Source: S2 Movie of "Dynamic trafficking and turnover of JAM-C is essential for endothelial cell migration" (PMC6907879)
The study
The authors study how the junctional adhesion molecule JAM-C, a membrane protein of endothelial cell junctions, is trafficked and turned over in cultured human umbilical vein endothelial cells (HUVECs), using tagged wild-type and mutant receptors, light and electron microscopy, and proximity-labelling proteomics.

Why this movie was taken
It is the wild-type half of a pair; the companion movie shows a JAM-C mutant with the four lysines of its cytoplasmic tail changed to arginine. HUVECs were transfected with wild-type murine JAM-C carrying EGFP in its extracellular part, so brightness (greyscale, single panel) reports tagged JAM-C; expression can differ between cells. Bafilomycin (100 nM), a V-ATPase inhibitor that blocks the acidification needed for lysosomal degradation, was added at t = 0, before imaging. Live confocal time-lapse at 37°C; each frame is a maximum intensity projection of a z-stack. The printed clock runs from 00:00 to 49:00 (apparently min:s) over 55 frames. No scale bar is visible in the supplied frames.

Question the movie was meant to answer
Where is wild-type JAM-C in these cells, and does its distribution change over time in bafilomycin, and if so how?

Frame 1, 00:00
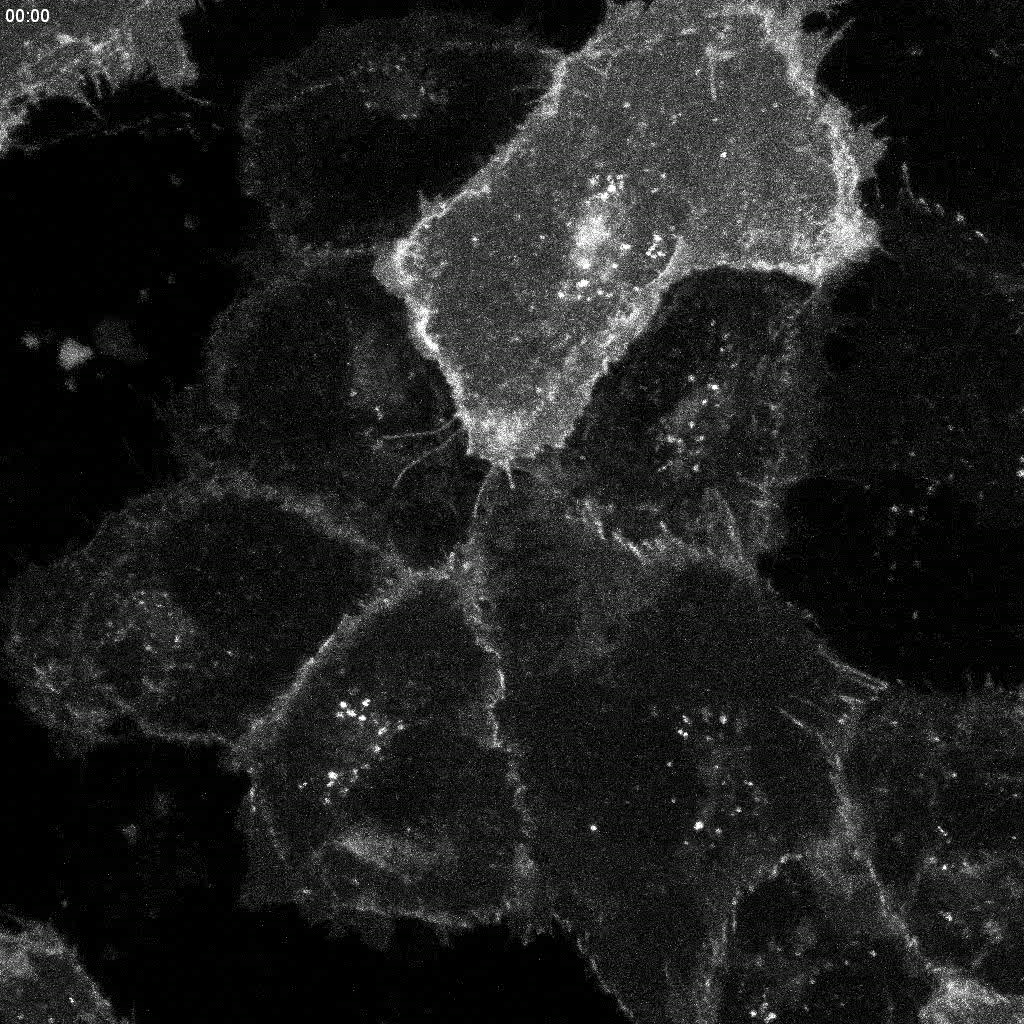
These endothelial cells form a patchy monolayer, with JAM-C spread between the surface and internal stores. JAM-C is a single-pass adhesion receptor that binds JAM family partners on neighbouring cells through its extracellular domains. Surface levels reflect a balance between delivery from the Golgi and endocytosis, after which receptors either recycle or are sorted through late endosomes to lysosomes. That last step needs V-ATPase acidification, so bafilomycin should trap any JAM-C bound for degradation in vesicles; the lysine-free mutant will test whether tail lysines, the possible ubiquitination sites, direct it there.

At the start, tagged JAM-C lines many cell borders, most clearly between touching transfected cells, and covers the rest of the plasma membrane, including thin processes reaching over neighbours. The strongest expresser has a bright membrane sheet and a juxtanuclear patch, probably Golgi. Around that patch, and in several dimmer cells, JAM-C sits in clustered perinuclear puncta, probably endosomes or lysosomes, although no marker identifies them. Because these puncta exist at time zero, they give the baseline, probably of normal turnover. Since the EGFP faces the vesicle lumen, where acid dims it, later brightening could reflect neutralisation as well as accumulation.

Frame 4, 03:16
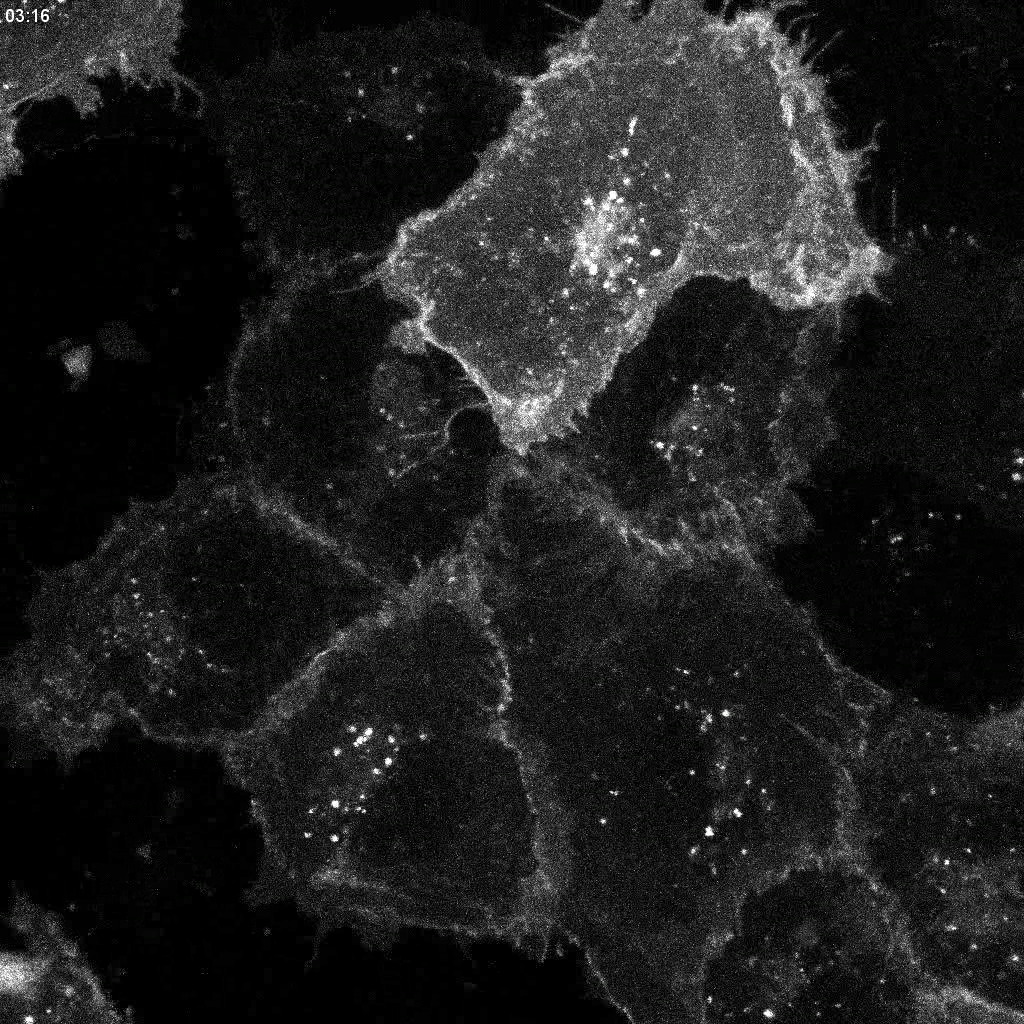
JAM-C still spans the surface and internal stores, but its vesicles are already gaining signal. Puncta brighten by roughly a sixth or more in the strongest expresser, the lower cell left of centre and the large central cell, while the surface dims by several per cent. In the strongest expresser, a group of small puncta beside the juxtanuclear patch gives way early to one bright spot, which persists, so the vesicles have probably clustered or fused. Other puncta string out away from the patch, one elongated, as expected of carriers moving along microtubules. After only three minutes, the gain more likely reflects relief of acid quenching, movement or settling focus than a large store of undegraded receptor.

JAM-C still lines the borders, although the membranes carrying it are remodelling. The strongest expresser's broad end ruffles while its narrow end draws back slightly, and a rounded gap opens beside that end with a JAM-C-bearing process curving around it. Slight dimming of the surface could be bleaching, so it does not yet show net internalisation.

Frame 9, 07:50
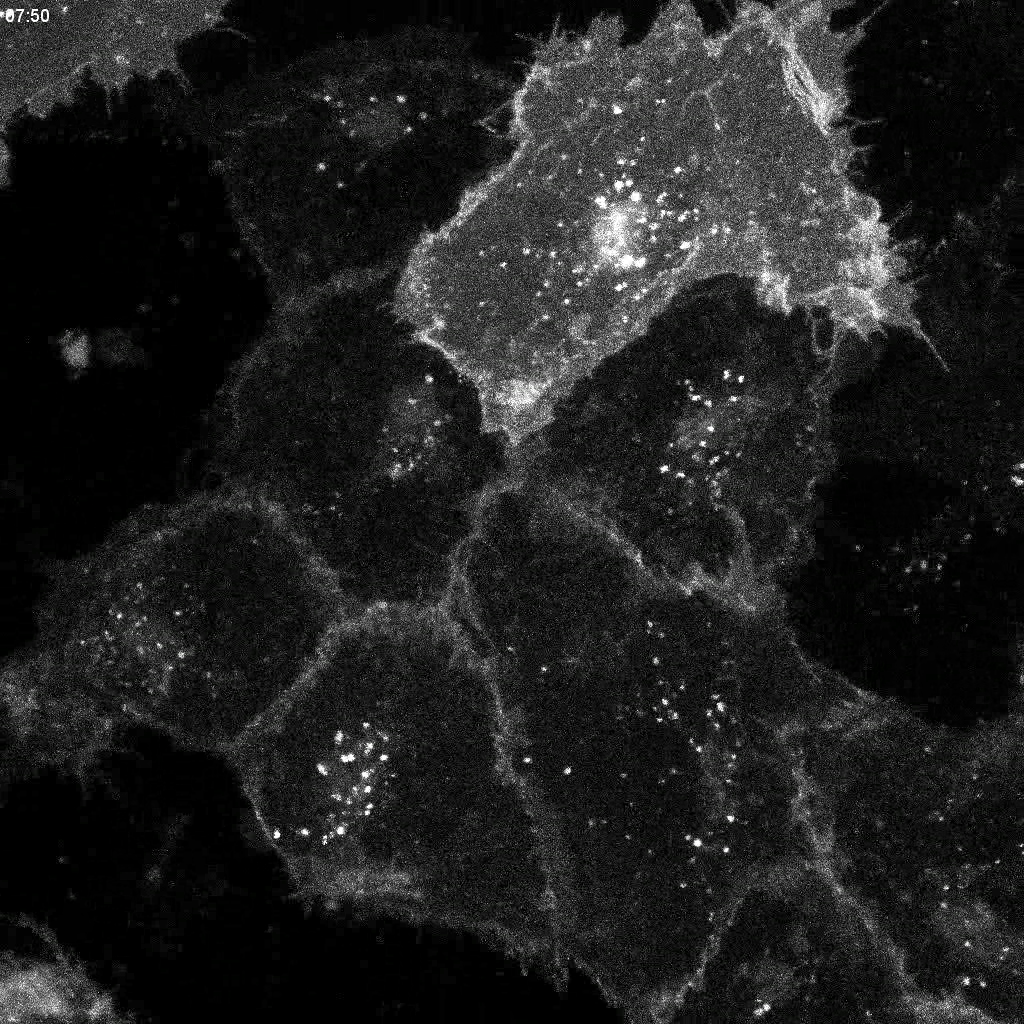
JAM-C is becoming more concentrated in vesicles, although part of the apparent rise is optical. Bright puncta grow more numerous around the juxtanuclear patch of the strongest expresser, in the neighbour beneath it and in other dimmer cells. Between 04:34 and 05:52, however, the surface and borders brighten with them, by roughly a tenth, so a focus or illumination change probably contributes to that shared step. Puncta in the large central cell keep brightening afterwards while the surface stays level, which fits bafilomycin revealing JAM-C in the degradative pathway. Neutralisation could unquench EGFP already in acidic compartments, while newly arriving receptor that escapes breakdown adds to it. Relief of quenching should level off, whereas trapping should continue.

JAM-C persists at the borders and on the surface sheet, so vesicle loading has not visibly emptied the surface pool. The junctions remain mobile: the left-hand neighbour and the lower cell come to share a longer, more level border where four cells nearly meet, and the strongest expresser's broad end advances with filopodia while its narrow end blunts. The gap beside that narrow end closes by 05:52 and its curved process shortens and disappears, so both were transient.

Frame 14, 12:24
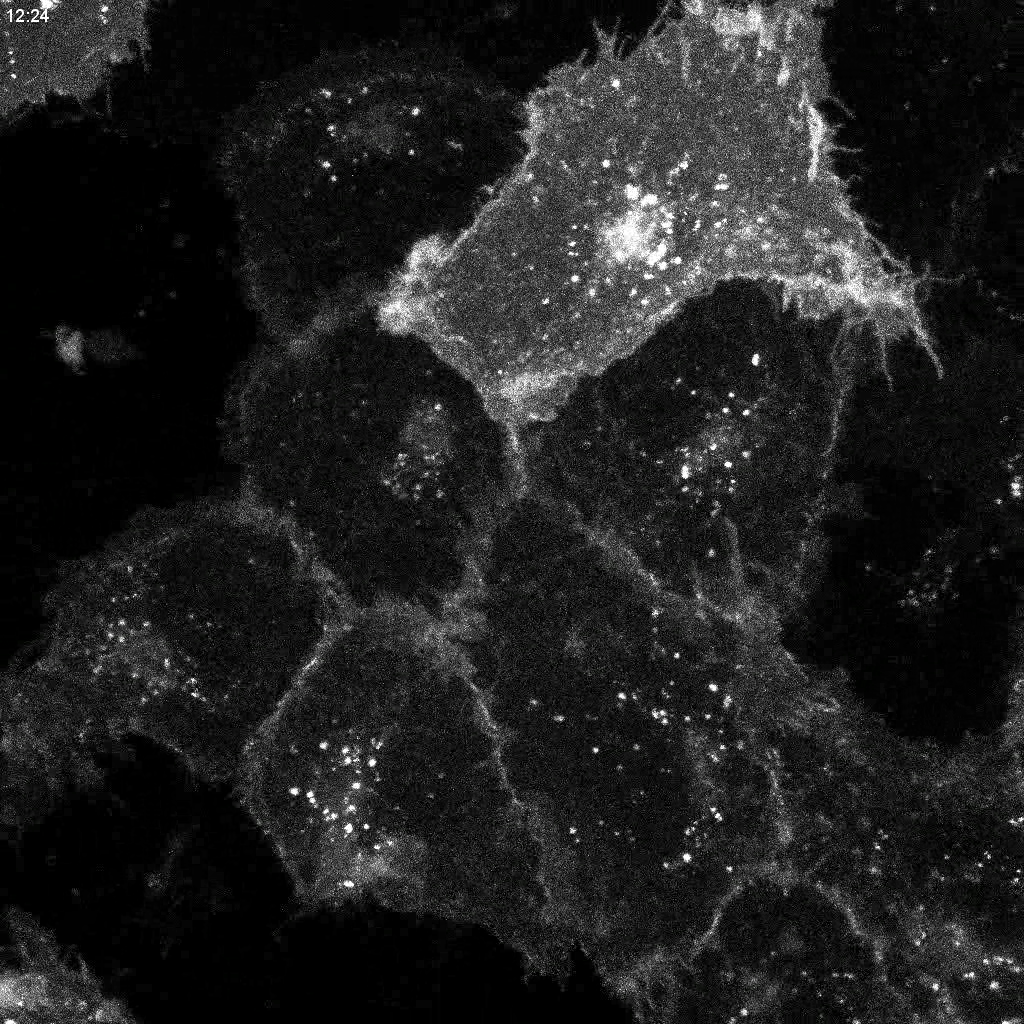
JAM-C vesicle loading is now uneven, strongest in the large central cell. Its resolvable puncta increase by about half, spreading around and over the nuclear region, and their summed signal rises by nearly half while the surface stays level. Puncta also become more visible at lower right, but they gain little around the strongest expresser's juxtanuclear patch, and in the lower-left cell they brighten slightly without multiplying. Relief of acid quenching may be levelling off in those cells, whereas the central cell is probably still delivering receptor to compartments that cannot degrade it. The vesicles stay mobile: beneath the strongest expresser, one punctum separates outward from the perinuclear cluster and brightens, perhaps by meeting another, so not all traffic runs inward.

The strongest expresser is changing shape. From about 10:27 its left corner builds a ruffle rich in JAM-C-bearing membrane, probably folded, while its right flank draws in, leaving a spiked extension. As its narrow end withdraws, the two neighbours beneath meet along a longer JAM-C-lined border. Some lower borders become thinner or fainter, which may reflect reduced membrane overlap or bleaching, so JAM-C loss from junctions is unproven.

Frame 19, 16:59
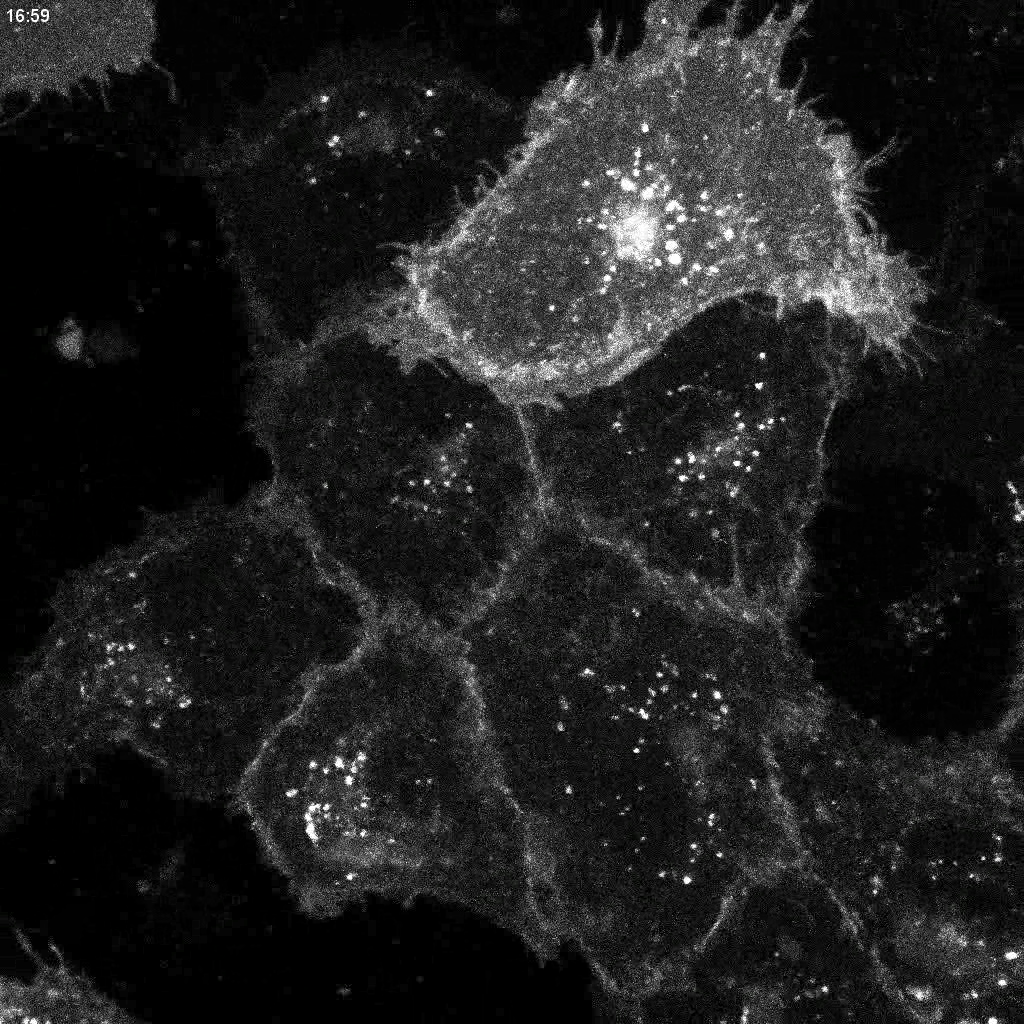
JAM-C vesicles now look broader and better filled in some cells rather than clearly more numerous everywhere. Around the strongest expresser's juxtanuclear patch, puncta broaden slightly, crowd closer and form short chains, but their summed signal stays level, so this is mainly regrouping, although some are saturated and a small gain could be hidden. The neighbour beneath it does gain, by roughly a quarter. In the lower cell left of centre, separate puncta end as a tight, elongated cluster. Endosomes are probably travelling inward and docking or fusing while receptor that cannot be degraded collects inside, although puncta closer than the resolution limit would look the same. Loading remains uneven: puncta in the large central cell shift without a clear gain.

JAM-C stays on the surface and at borders, so internal build-up has not depleted either. The strongest expresser's left ruffle spreads into a flatter, spiky edge while its narrow end retracts into a blunt curve. The neighbours beneath keep a thin JAM-C border behind it, and the fuzzy border below tightens into a clearer line, probably as membrane overlap shrinks.

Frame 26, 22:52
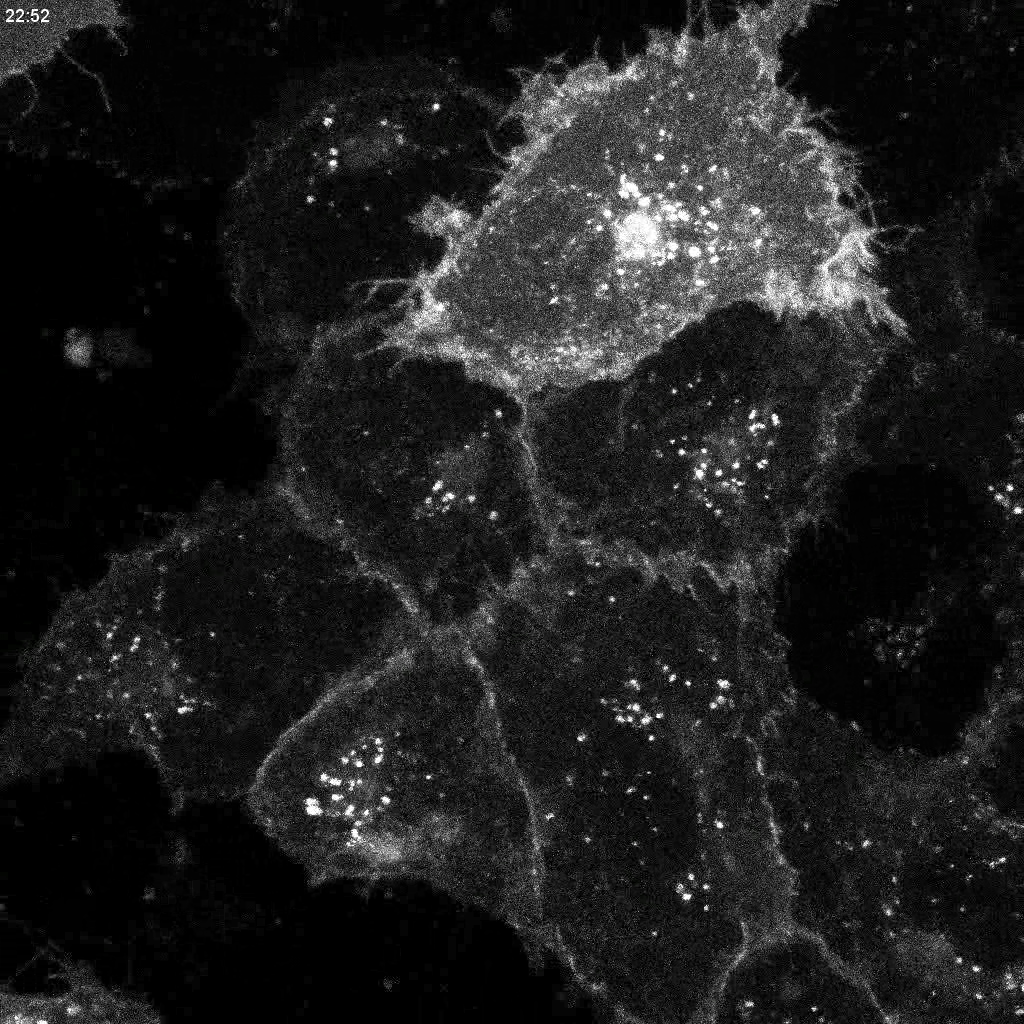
JAM-C is now redistributing among vesicles that are already loaded rather than filling many new ones. Around the strongest expresser's juxtanuclear patch, puncta stay densely packed but rearrange repeatedly, with finer ones extending toward its right flank. In the large central cell, scattered puncta draw into small groups, and the neighbours beneath the strongest expresser also show tighter clusters. The lower cell's elongated cluster instead breaks up into separate bright spots, so at least part of it was docked vesicles rather than one fused compartment. This fits late endosomes or lysosomes that keep moving and docking while holding undegraded receptor, though further accumulation is hard to separate from clustering.

JAM-C still marks the surface and borders. The lower cell's left border tightens into a smooth line, while the border above the large central cell becomes serrated, perhaps through uneven actin pulling or interdigitating protrusions. The strongest expresser's left corner folds back into filopodia, and a compact ruffle appears on its upper-left flank near 22:12.

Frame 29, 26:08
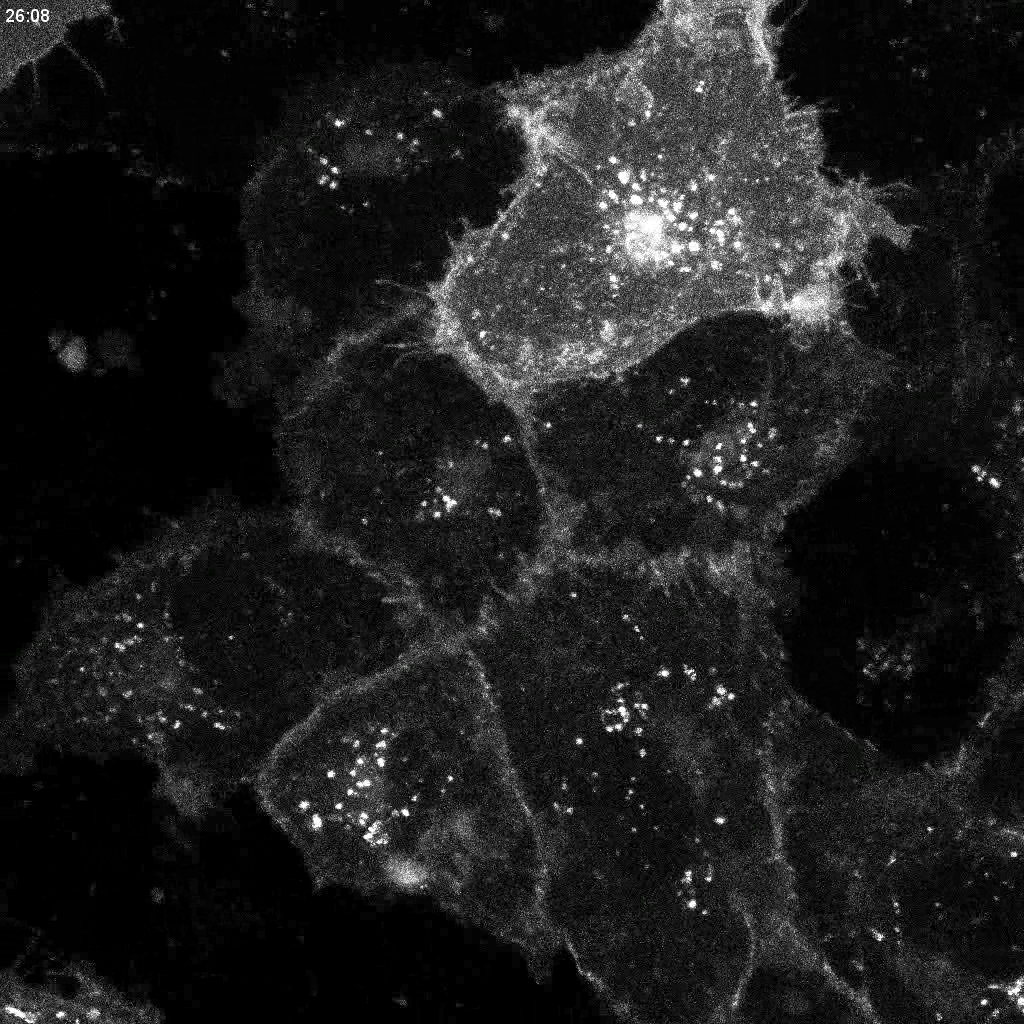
JAM-C stores around the strongest expresser's juxtanuclear patch now look like larger, rounder, better separated vesicles. A clump just above the patch moves outward by 24:10, and a large round punctum stands there from 24:49, so vesicles probably fused or pulled apart. Neutralised late endosomes or lysosomes can swell as undegraded cargo collects, but saturation also makes bright puncta look bigger. In the dimmer cells, vesicles mostly rearrange: the right-hand neighbour's puncta form an arc around a faint perinuclear haze, and the lower cell's spots spread apart, with no clear gain in number. Slow retention therefore fits better than a new wave of uptake.

JAM-C remains on the surface and borders. The strongest expresser's right-flank ruffle folds inward and condenses into a bright knot at the lower corner, probably stacked membrane rather than recruited receptor. Its upper-left flank smooths as a new ruffle forms higher up. The border between the left-hand neighbour and the lower-left cell turns broader and fringed, suggesting renewed membrane overlap.

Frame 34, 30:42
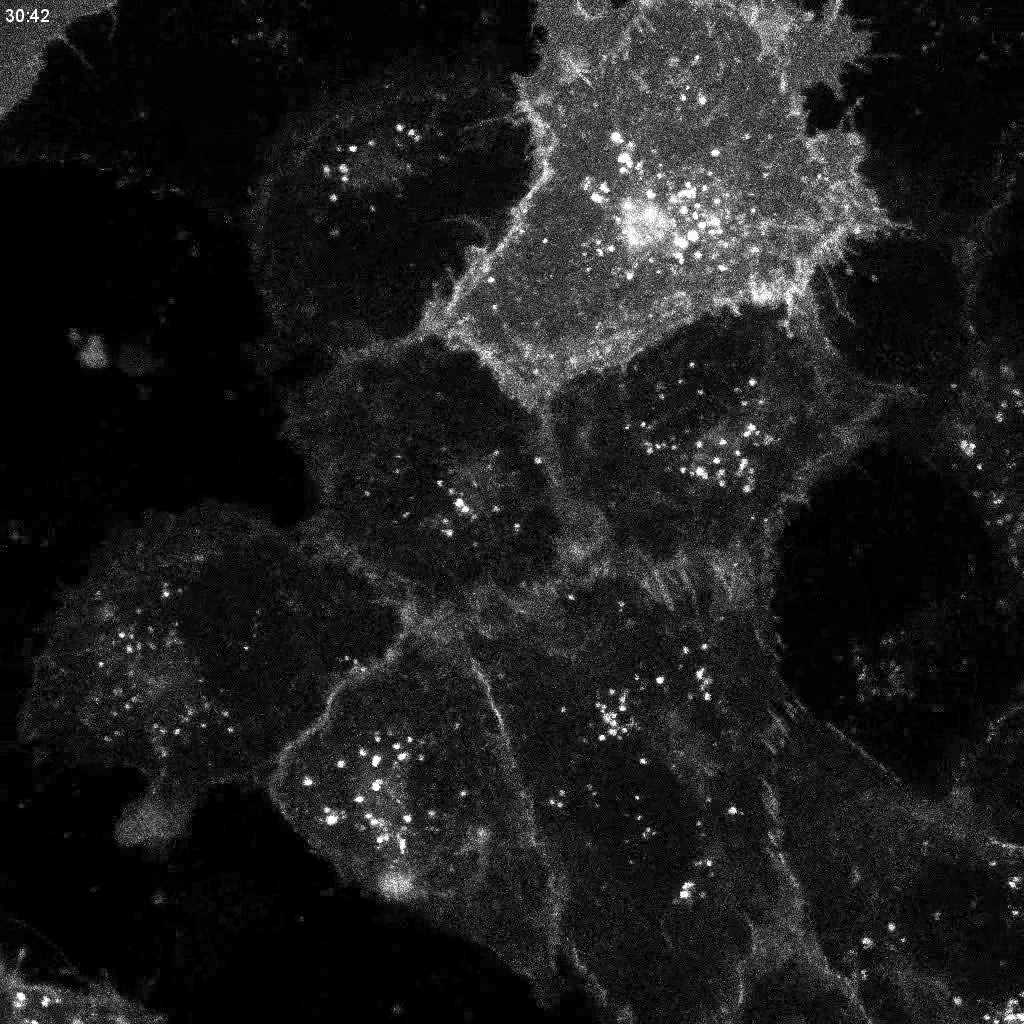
JAM-C-loaded vesicles are still moving and docking, with no clear new wave of filling. Above the strongest expresser's juxtanuclear patch, separate puncta gather into a bright clump by 28:44, then spread into an outward chain, so this was probably reversible docking, at least in part. Others crowd on the patch's right side. In the right-hand neighbour beneath, puncta align in a curved row around 28:44–29:24, then scatter, as microtubule-guided traffic would do. The lower cell's vesicles look rounder and better separated, which fits retained cargo in swollen late endosomes or lysosomes, without proving fusion.

JAM-C also remains at the surface and borders. The strongest expresser's bright corner knot opens into spikes within about three minutes, supporting stacked membrane rather than recruited receptor. Its upper end broadens and sends out a spiky lamella, while its left corner tapers. The lower-left cell's small outgrowth lengthens into a blunt JAM-C-bearing process over the cell-free space, perhaps a protrusion or an attachment left behind as the edge moves. Where the two neighbours meet the large central cell, the border becomes broad and fringed, probably through overlapping protrusions, whereas the lower cell's left border sharpens.

